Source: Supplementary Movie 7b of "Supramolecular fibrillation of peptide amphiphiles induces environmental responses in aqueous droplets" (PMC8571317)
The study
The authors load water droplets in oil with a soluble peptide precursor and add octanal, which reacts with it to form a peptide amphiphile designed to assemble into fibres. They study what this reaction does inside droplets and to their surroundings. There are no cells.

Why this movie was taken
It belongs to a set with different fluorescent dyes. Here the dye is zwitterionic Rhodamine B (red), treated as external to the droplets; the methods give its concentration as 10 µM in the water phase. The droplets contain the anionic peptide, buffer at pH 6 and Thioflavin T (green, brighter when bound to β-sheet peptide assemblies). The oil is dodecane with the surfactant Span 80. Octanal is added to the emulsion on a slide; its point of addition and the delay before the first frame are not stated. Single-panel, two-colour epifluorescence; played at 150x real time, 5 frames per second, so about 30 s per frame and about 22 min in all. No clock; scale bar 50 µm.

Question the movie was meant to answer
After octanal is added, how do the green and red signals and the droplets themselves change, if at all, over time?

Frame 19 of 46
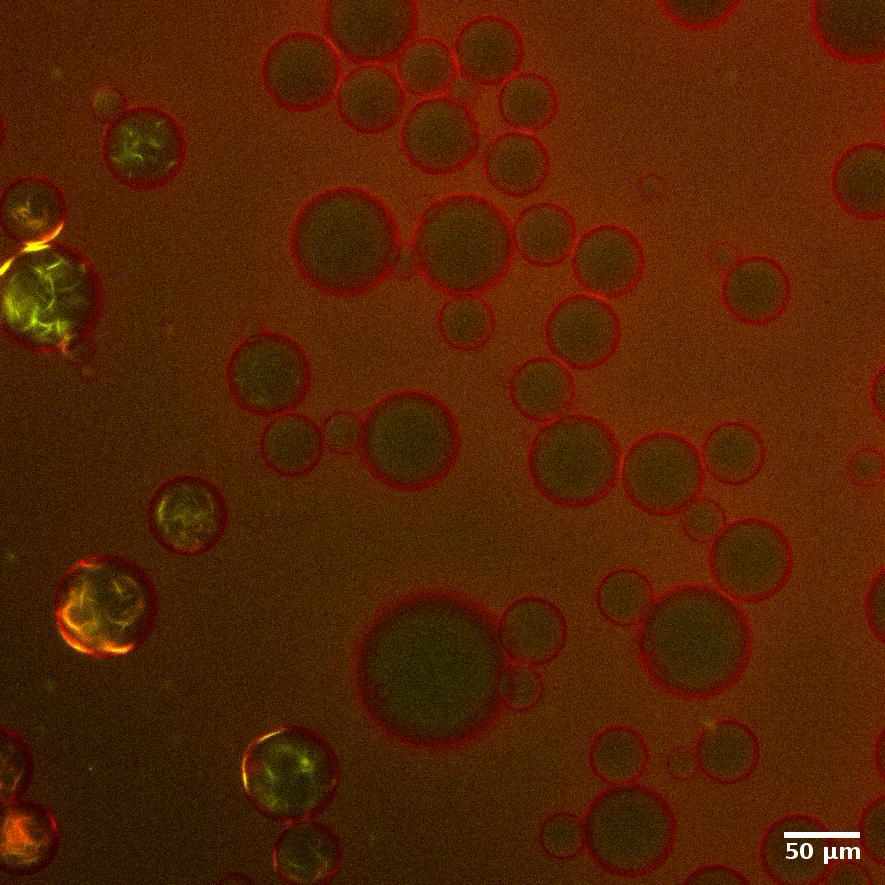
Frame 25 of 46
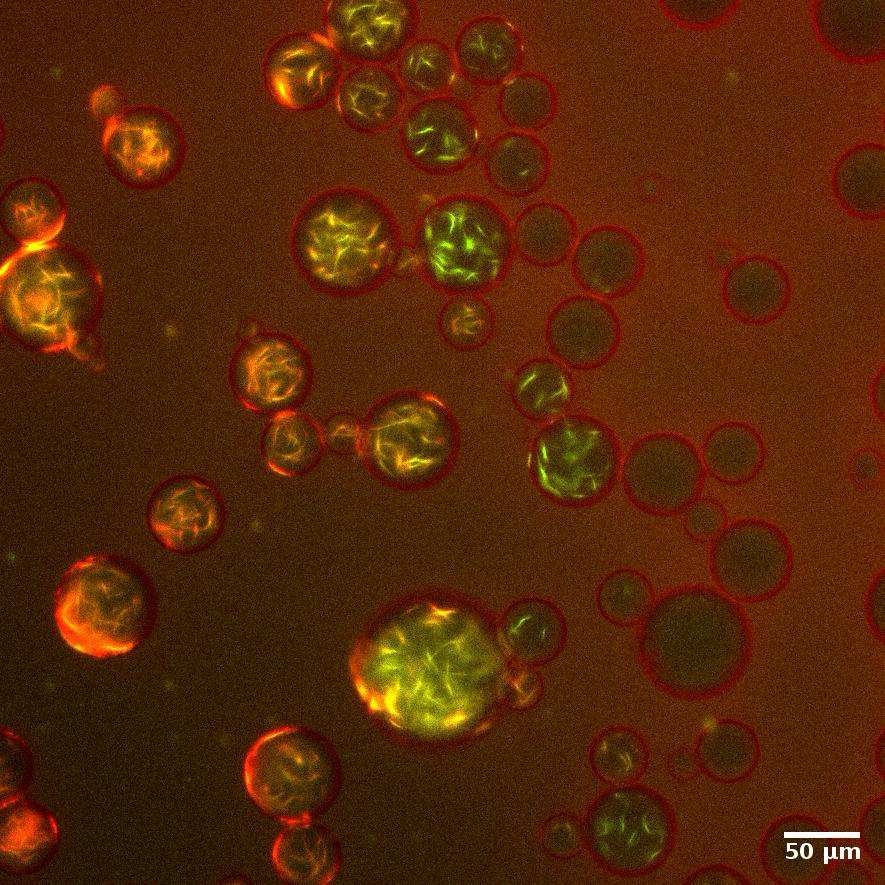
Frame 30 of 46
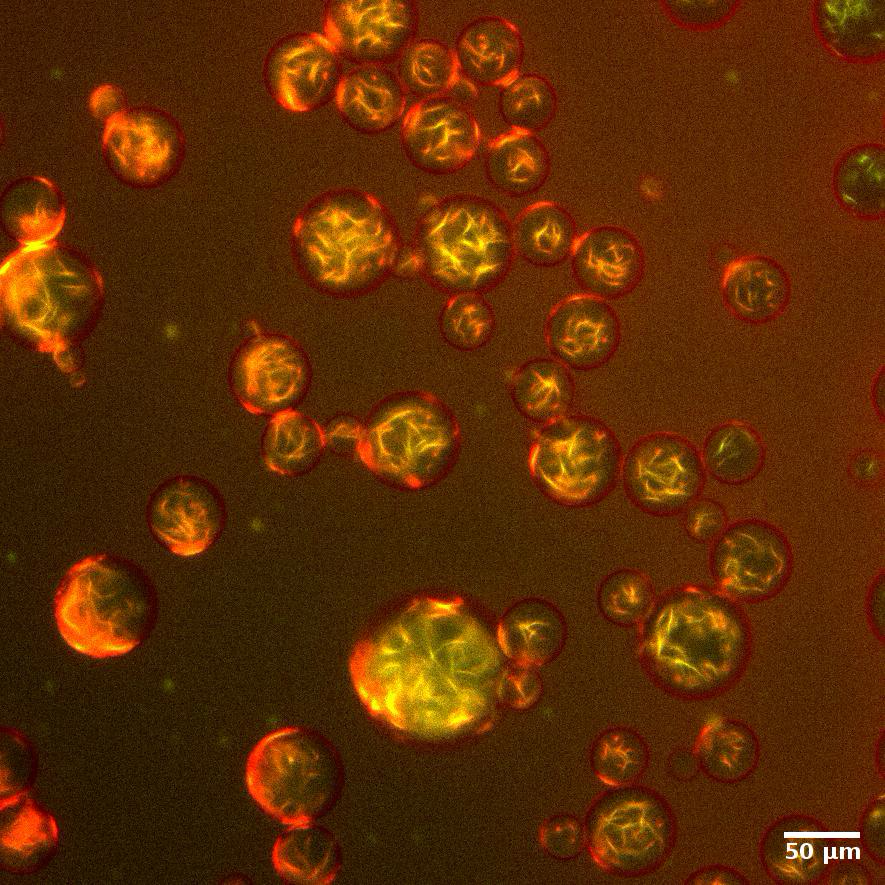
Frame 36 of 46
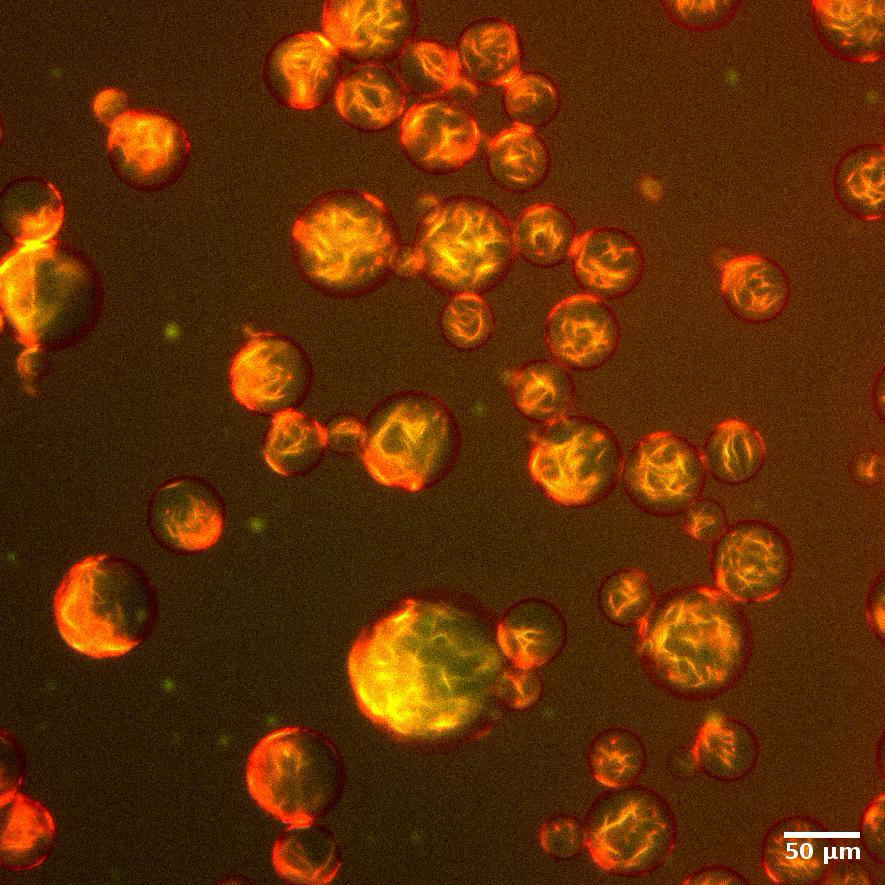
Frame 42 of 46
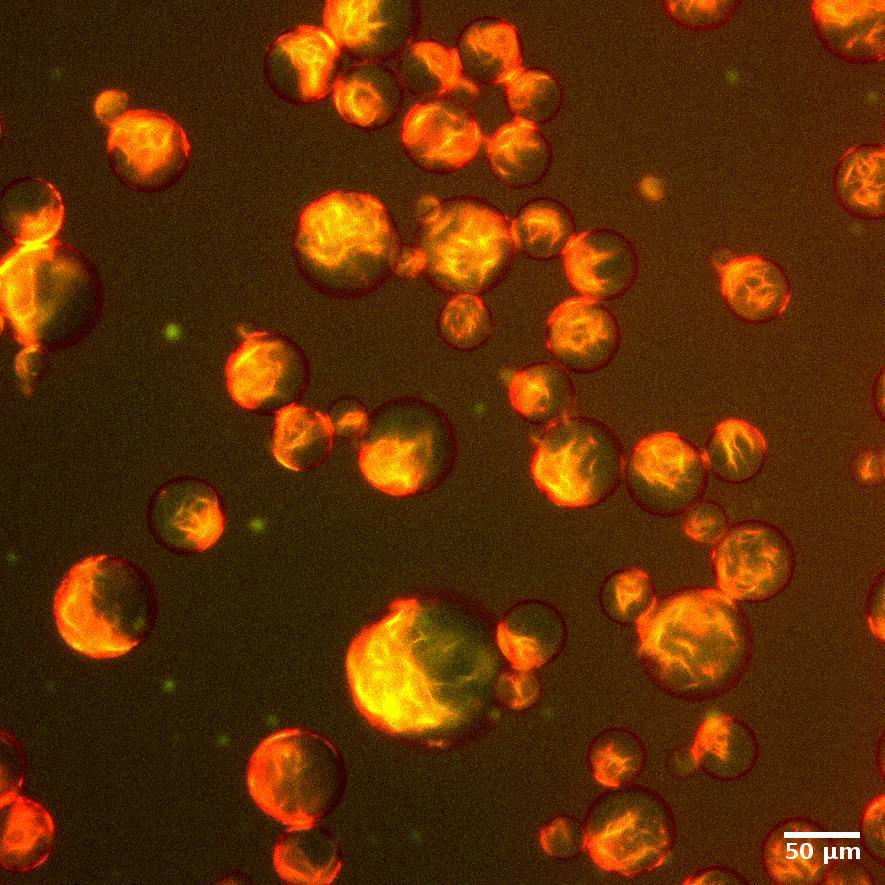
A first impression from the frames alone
First-lit rim sites and rhodamine-rich caps may mark where the fibre mass later collects. Seen: the isolated early reactor lights along the source-side rim at frames 16-17 and ends with its mass there. The left-edge pair lights at the contact at frame 17 and ends with fibres converging on it. The chain-end droplet gains rim caps on its upper side and toward its small neighbour (about 24-33) and ends with its mass on the neighbour side. The left member of the upper pair carries caps on its upper and left rim (about 29-40) and collapses upward. The match is imperfect, because some droplets have several caps and only one wins. Inference: early interfacial deposits act as anchors, so nucleation history sets later polarity. This could explain why neighbours choose different sides.

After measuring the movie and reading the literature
Early edge patches loosely foretell fibre side
In one movie of water droplets filling with peptide fibres, the side of the edge where fibres and dye gather in the first few minutes matches the side where the fibre mass ends up in about two thirds of droplets, but the very first bright spot matters less, and the edge is not a better guide than the middle in two other movies.

Two things come first. The decisive test, making a patch on purpose by local octanal delivery or marking caps, cannot be run on this movie. And the test that could have made the rim special failed to repeat: in the TAMRA movie (Movie 9) the interior fibres foretell the final side as well as or better than the rim, and in the dye-free movie (Movie 2) the rim does not foretell it at +1 or +2 frames once poor tracks and the rim itself are left out.

What is seen in this movie: each droplet fills with short fibres, which then gather on one side. I followed 39 droplets. The first rim signal lies within 45 degrees of the final mass in 16 of 30, and red caps five frames later in 22 of 33, more than shuffled droplets give, including shuffles among near neighbours. Octanal arriving from the left and droplet contacts both contribute, but neither accounts for the link alone.

With the rim excluded from the final measurement, caps at three to seven frames after onset fall within 45 degrees in 20-21 of 34 droplets and the interior centroid in 12-13 of 34; the paired difference is modest (p about 0.02, uncorrected; green rim p 0.008 to 0.21). One frame after onset there is no difference. So the reader's central idea, that the first-lit site sets polarity, is not supported; a weaker version, that slightly later interface patches bias it, holds here only.

Of the four named examples, the isolated early reactor, the largest droplet and the left-edge pair fit, the last being frame-cut. The left member of the upper pair fits only a later cap. The chain-end droplet does not end toward its neighbour. One first cap slides away and loses; one droplet turns about 140 degrees. Only 2 of 39 rim patterns rotate, and the strongest of several caps wins in 12 of 20, near chance.

The paper shows this field in Fig. 3d and Supp. Fig. 8, plots edge against middle in Supp. Fig. 5 and contact accumulation in Supp. Fig. 11, but does not ask which side wins. The nearest principle, boundary attachments pulling a contracting network off centre, is known in actomyosin droplets (PMC7173961). The simplest reading is that early asymmetry persists; anchoring remains an inference.

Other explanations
1. Plain persistence: early patches are part of the final mass already in place. Fits Movies 9 and 2, where the interior does as well or better, and +10 here. Against, only the +3 to +7 difference here. About 0.4.
2. Shared octanal direction: onset follows a plane (R2 0.96, source -165); first rims face it (0.45, u 3.6), final masses weakly (0.28, u 2.2). Contributes, but global and near-neighbour shuffles leave the correlation. About 0.1 alone.
3. Contacts collect fibres (Supp. Fig. 11). Final angle to the nearest contact 55 deg against 65-67 by chance, p=0.07-0.09; without seven contact- or satellite-dominated droplets the link is 0.33 (p=0.015) for first rim, 0.59 (p=0.0002) for caps. Contributor; about 0.1 alone.
4. Artefact: off-centre circles, neighbour glow, red saturation (5% of pixels at f46), 2D projection. Circles corrected and neighbours masked; green and red final angles agree. About 0.05.

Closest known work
PMC7173961 (opened, passages): nearest. Contracting actomyosin in water-in-oil droplets turns polar because transient boundary attachments pull the contraction centre to one side. Same: boundary attachment as a source of polarity. Differs: motor-driven, size-dependent; no first-attachment against final-angle map in the passages read. What is left as new is only a moderate angular association in a motor-free peptide system, mechanism untested.
PMC8571317 (source, opened): core-to-cortex movement and contact accumulation; no test of side.
PMC7295813 (abstract only): actomyosin tug-of-war sets position in droplets.
PMC11322001 (abstract only): peptide-DNA filaments placed at cortex or lumen by crosslinker design.

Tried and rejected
First nucleation site as determinant: no better than interior at +1. Rim better than interior as a general rule: fails in Movie 9 (interior better at +3 to +7) and Movie 2. Nearest neighbour: mean cos 0.09, p=0.24. Strongest cap wins: 12/20 against 8.9 expected. General sliding or rotation: 2/39; the same measure finds the visibly turning droplet. Early whole-mass vector: 0.23-0.26, p=0.16-0.20 against global shuffle, but p=0.03 at +3 against random or near-neighbour angles. Interior at +1 predicts weakly here (0.30, p=0.03). A check returned nothing and was replaced by a check. Not blind; lags and thresholds not pre-set; no multiple-test correction. Movies 6b and 7a not quantified.

